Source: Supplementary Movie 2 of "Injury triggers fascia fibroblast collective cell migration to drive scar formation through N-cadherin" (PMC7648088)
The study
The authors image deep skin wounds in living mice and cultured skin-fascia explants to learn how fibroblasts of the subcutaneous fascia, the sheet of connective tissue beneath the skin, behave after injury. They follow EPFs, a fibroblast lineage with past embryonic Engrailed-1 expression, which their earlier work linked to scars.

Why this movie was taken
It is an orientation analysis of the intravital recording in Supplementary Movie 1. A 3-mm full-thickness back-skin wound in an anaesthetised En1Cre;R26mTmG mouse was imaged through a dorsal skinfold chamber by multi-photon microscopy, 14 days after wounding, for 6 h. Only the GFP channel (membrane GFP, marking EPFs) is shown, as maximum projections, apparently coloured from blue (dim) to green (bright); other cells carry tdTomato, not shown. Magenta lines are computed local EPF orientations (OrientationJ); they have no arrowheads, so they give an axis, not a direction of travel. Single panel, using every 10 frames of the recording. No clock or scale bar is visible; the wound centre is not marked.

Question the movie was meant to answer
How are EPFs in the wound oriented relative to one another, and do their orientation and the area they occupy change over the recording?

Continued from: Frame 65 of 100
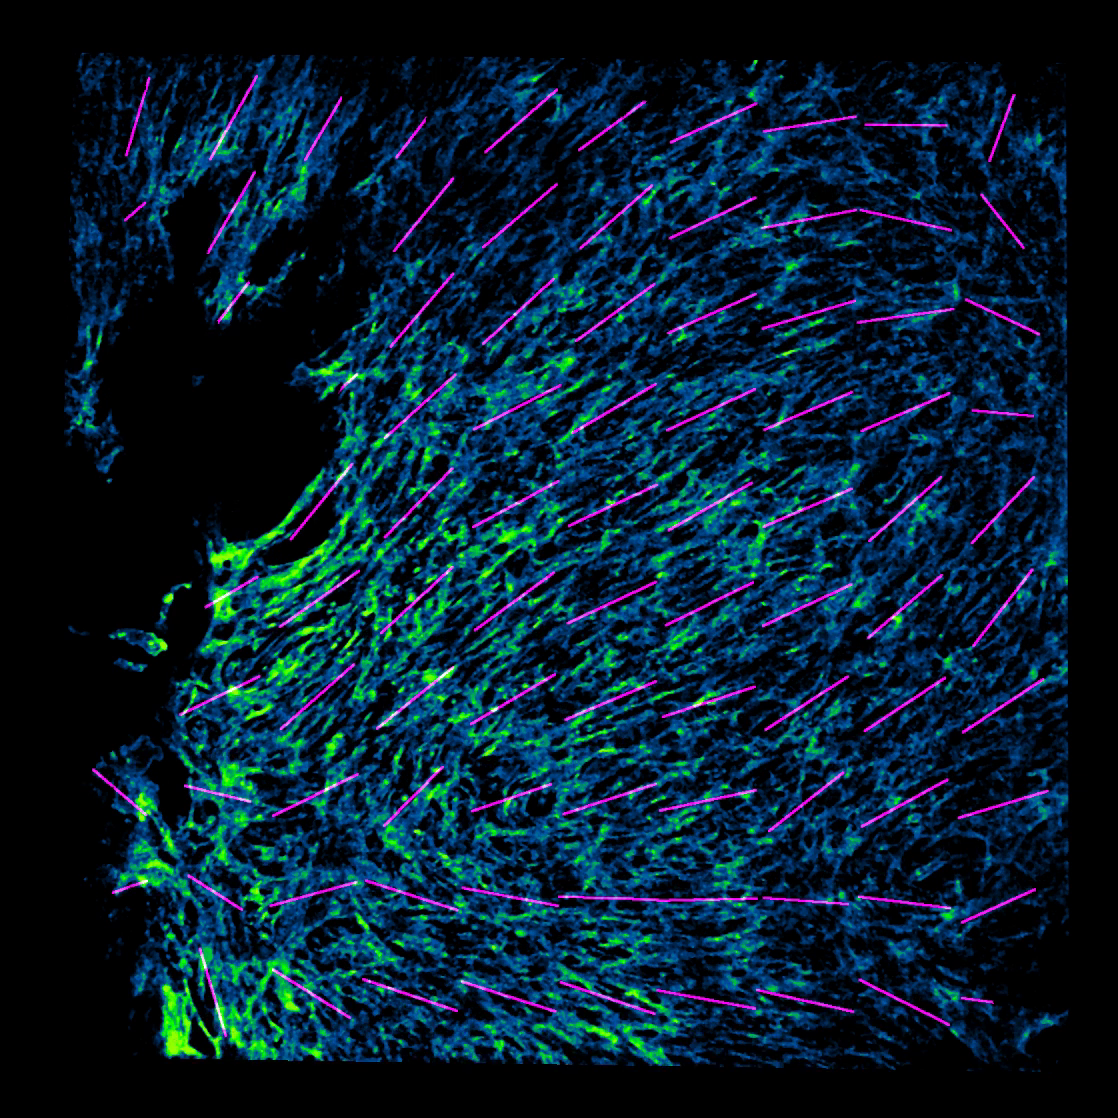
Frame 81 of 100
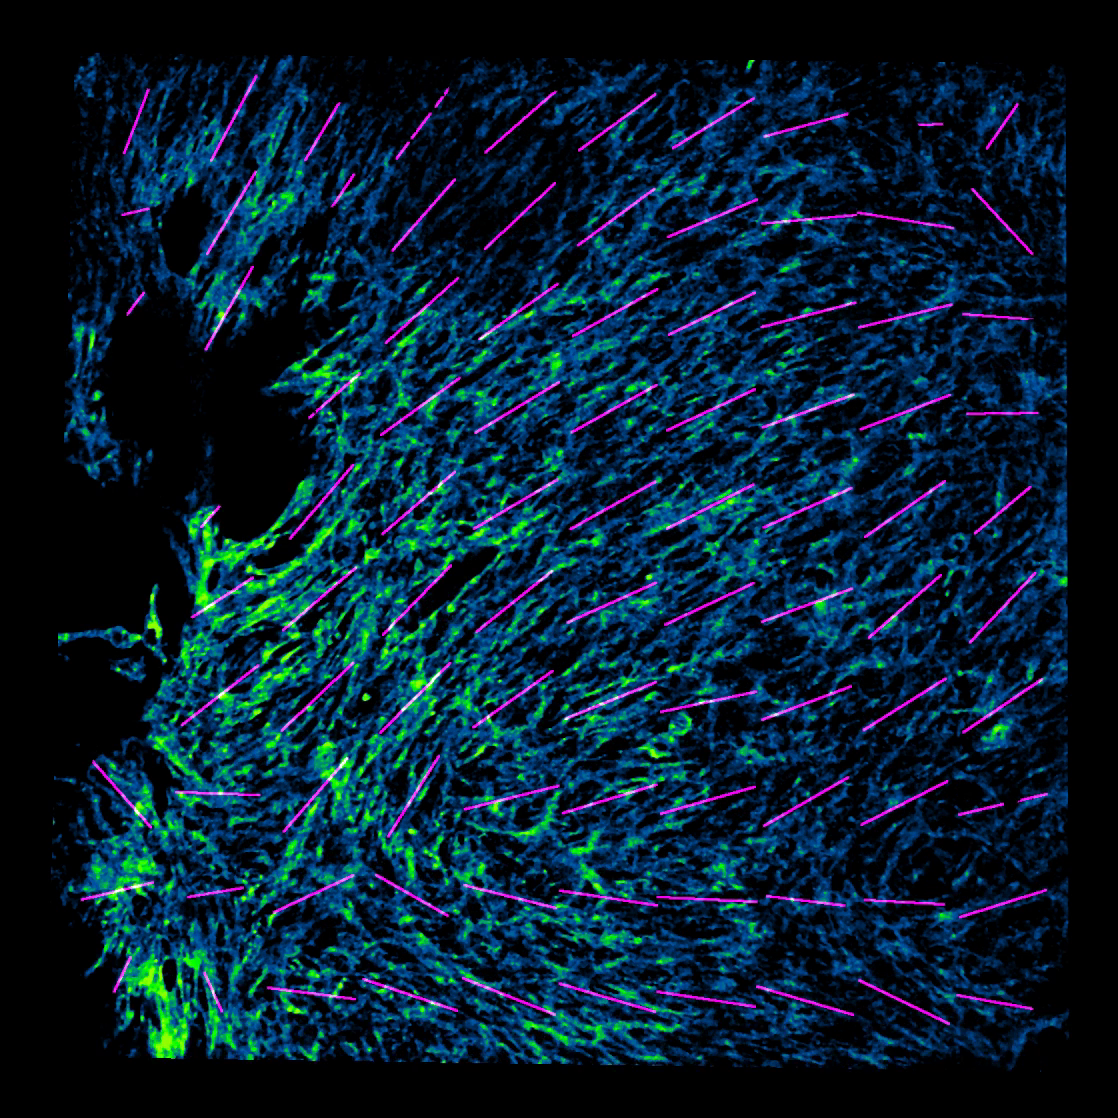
The EPF sheet and the group across the gap keep moving in the same direction, so the gap is not being closed by two fronts travelling toward each other. It narrows in this view because more EPFs appear in the neck, in the group across the gap and beyond the fan's edge; the full recording shows EPFs in these places from the start. The slit between the outlying strand and the fan narrows, and that strand becomes a broad patch with splayed outward processes. Seemingly detached cells remain active: one sends a longer, brighter process outward, while its arched neighbour straightens and their bodies now appear to touch.

Within the fan, neighbouring axes turn in opposite senses: two become steeper, while one just below tilts the other way, making a sharper seam. The full recording shows no matching steep axis there, so the seam may come from a differently aligned layer entering view rather than from cells turning. A narrow, axis-parallel opening also appears in the core; no tdTomato-bright vessel lies there and EPFs at other depths cross it, so it does not show the sheet tearing. Most core axes still hold.

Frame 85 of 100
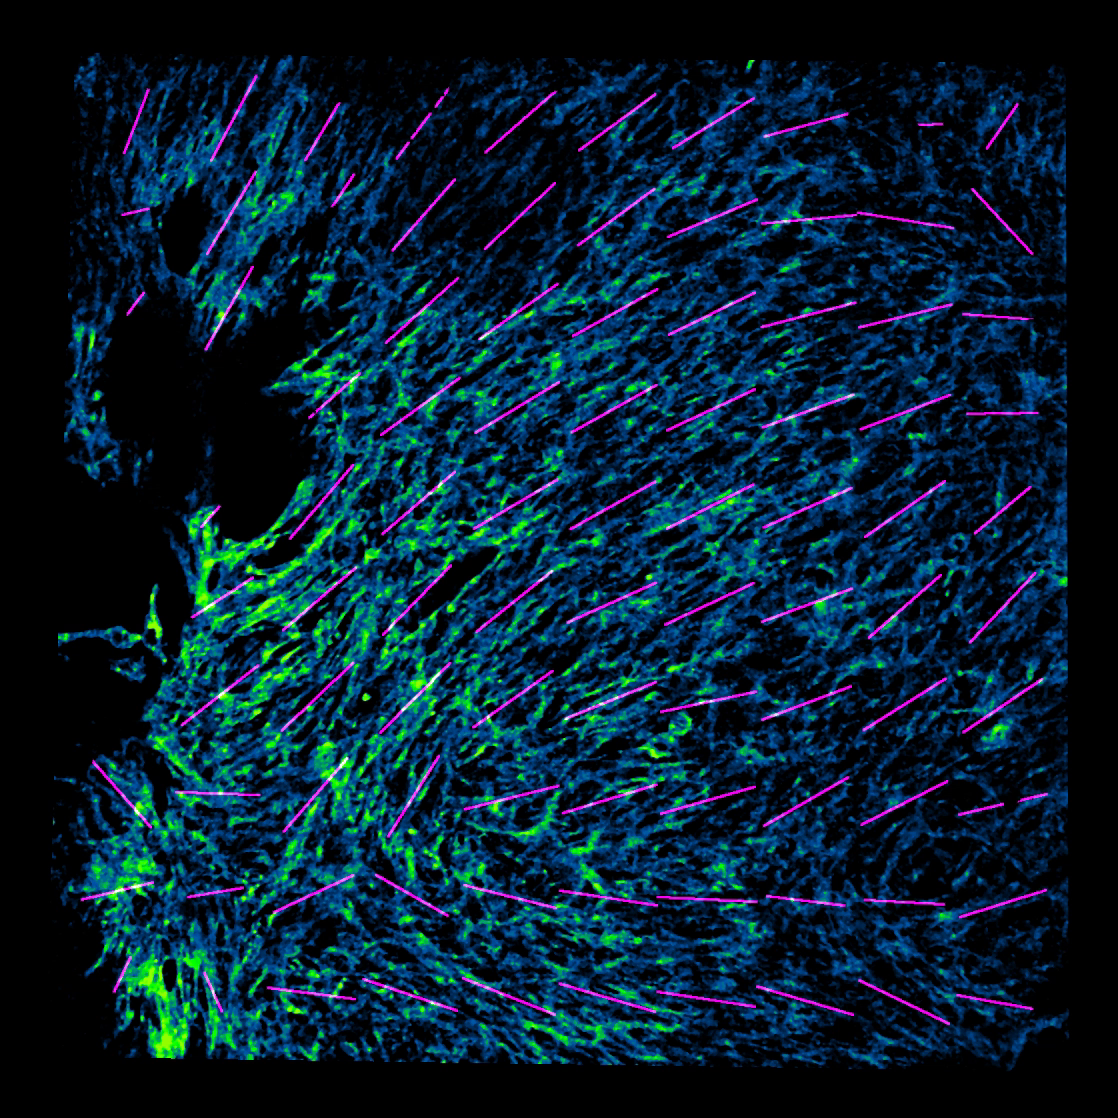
The EPFs show no visible change over this interval: the sheet's margin, the detached cells, the narrow opening in the core and every local axis match the previous view. Because the movie appears to hold each sampled image for several frames, this is most likely the same time point shown again. It therefore cannot tell us that the EPFs paused or that tension across the sheet reached balance. It also cannot test whether the core opening comes from cells separating or from a vessel coming into view, or whether the seam between differently aligned groups will last. Those readings stay open until the next sampled image.

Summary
EPFs behave as a mechanically coupled sheet that travels collectively along its own axis. The movie holds eight images, 51 min apart by the clock of the full recording (Supplementary Movie 1), and its last frame returns to the first image. Frame 25 is therefore about 1.7 h, frame 41 about 3.4 h, frame 65 about 5.1 h and frame 85 about 6 h. At the start, the EPFs share one oblique axis that turns gradually in a fan at one end. Throughout, the whole sheet moves toward that end, fastest in the first 51 min and at roughly half that speed by the last hours. By 6 h the core has moved by about 9% of the imaged width, but EPFs at the opposite margin by only about half as much, so the sheet also deforms. A stationary fleck in the full recording moves only about 1%, so the field itself did not drift; skin sliding under glass could still contribute. From about 1.7 h EPFs appear along a curved path at the opposite margin, and by 6 h in most of the cleft and channel, where the full recording shows they already were. EPFs at the fan's edge repeatedly changed shape. Other work attributes collective fascia EPF movement and matrix transport to N-cadherin contacts (PMC10461395); this movie shows neither matrix nor force.

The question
EPFs are strongly aligned with their neighbours, and this shared axis persists in the core from frame 1 to frame 85, changing by only a few degrees. Orientation changes mainly at the periphery: axes curve around the margin opposite the fan (frames 25–65), the group across the gap becomes closer to the sheet's direction (frames 1–41), and fan axes become less uniform (frames 52–85), so overall order falls slightly. The displayed area grows from about 43% to 67% of the frame, but this does not measure colonisation. In the full recording, EPF signal in the cleft is unchanged and that in the channel rises only slightly. The clearest true gain is in the small empty notch beside the fan, into which the tissue moves. The movie shows stable alignment and collective displacement along it, but cannot separate migration from pulling, or show direction relative to the unmarked wound centre.

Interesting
The sheet's flow converges as well as stretching: EPFs on either side of the notch move partly toward each other while the notch end outruns the opposite margin. This could be contraction focused there, or a pull from outside the field. I am confident of the displacement pattern, unsure of its cause; laser cuts and myosin inhibition would separate these.

A sharp seam appears inside the fan (frames 52–85), where steep axes meet oppositely tilted ones. It could be a real rearrangement, but the full recording does not show the steep axis, so overlapping layers with different axes are more likely. Depth-resolved orientation maps would decide.

EPFs ahead of the sheet extend, retract and bend, and a long process points away from it by frame 85. They look detached here, but in the full recording some are long strands rooted at the tissue margin. They may probe or remodel matrix before the sheet arrives. I am fairly confident that they change shape, not that they lead; selective ablation with collagen imaging would test this.

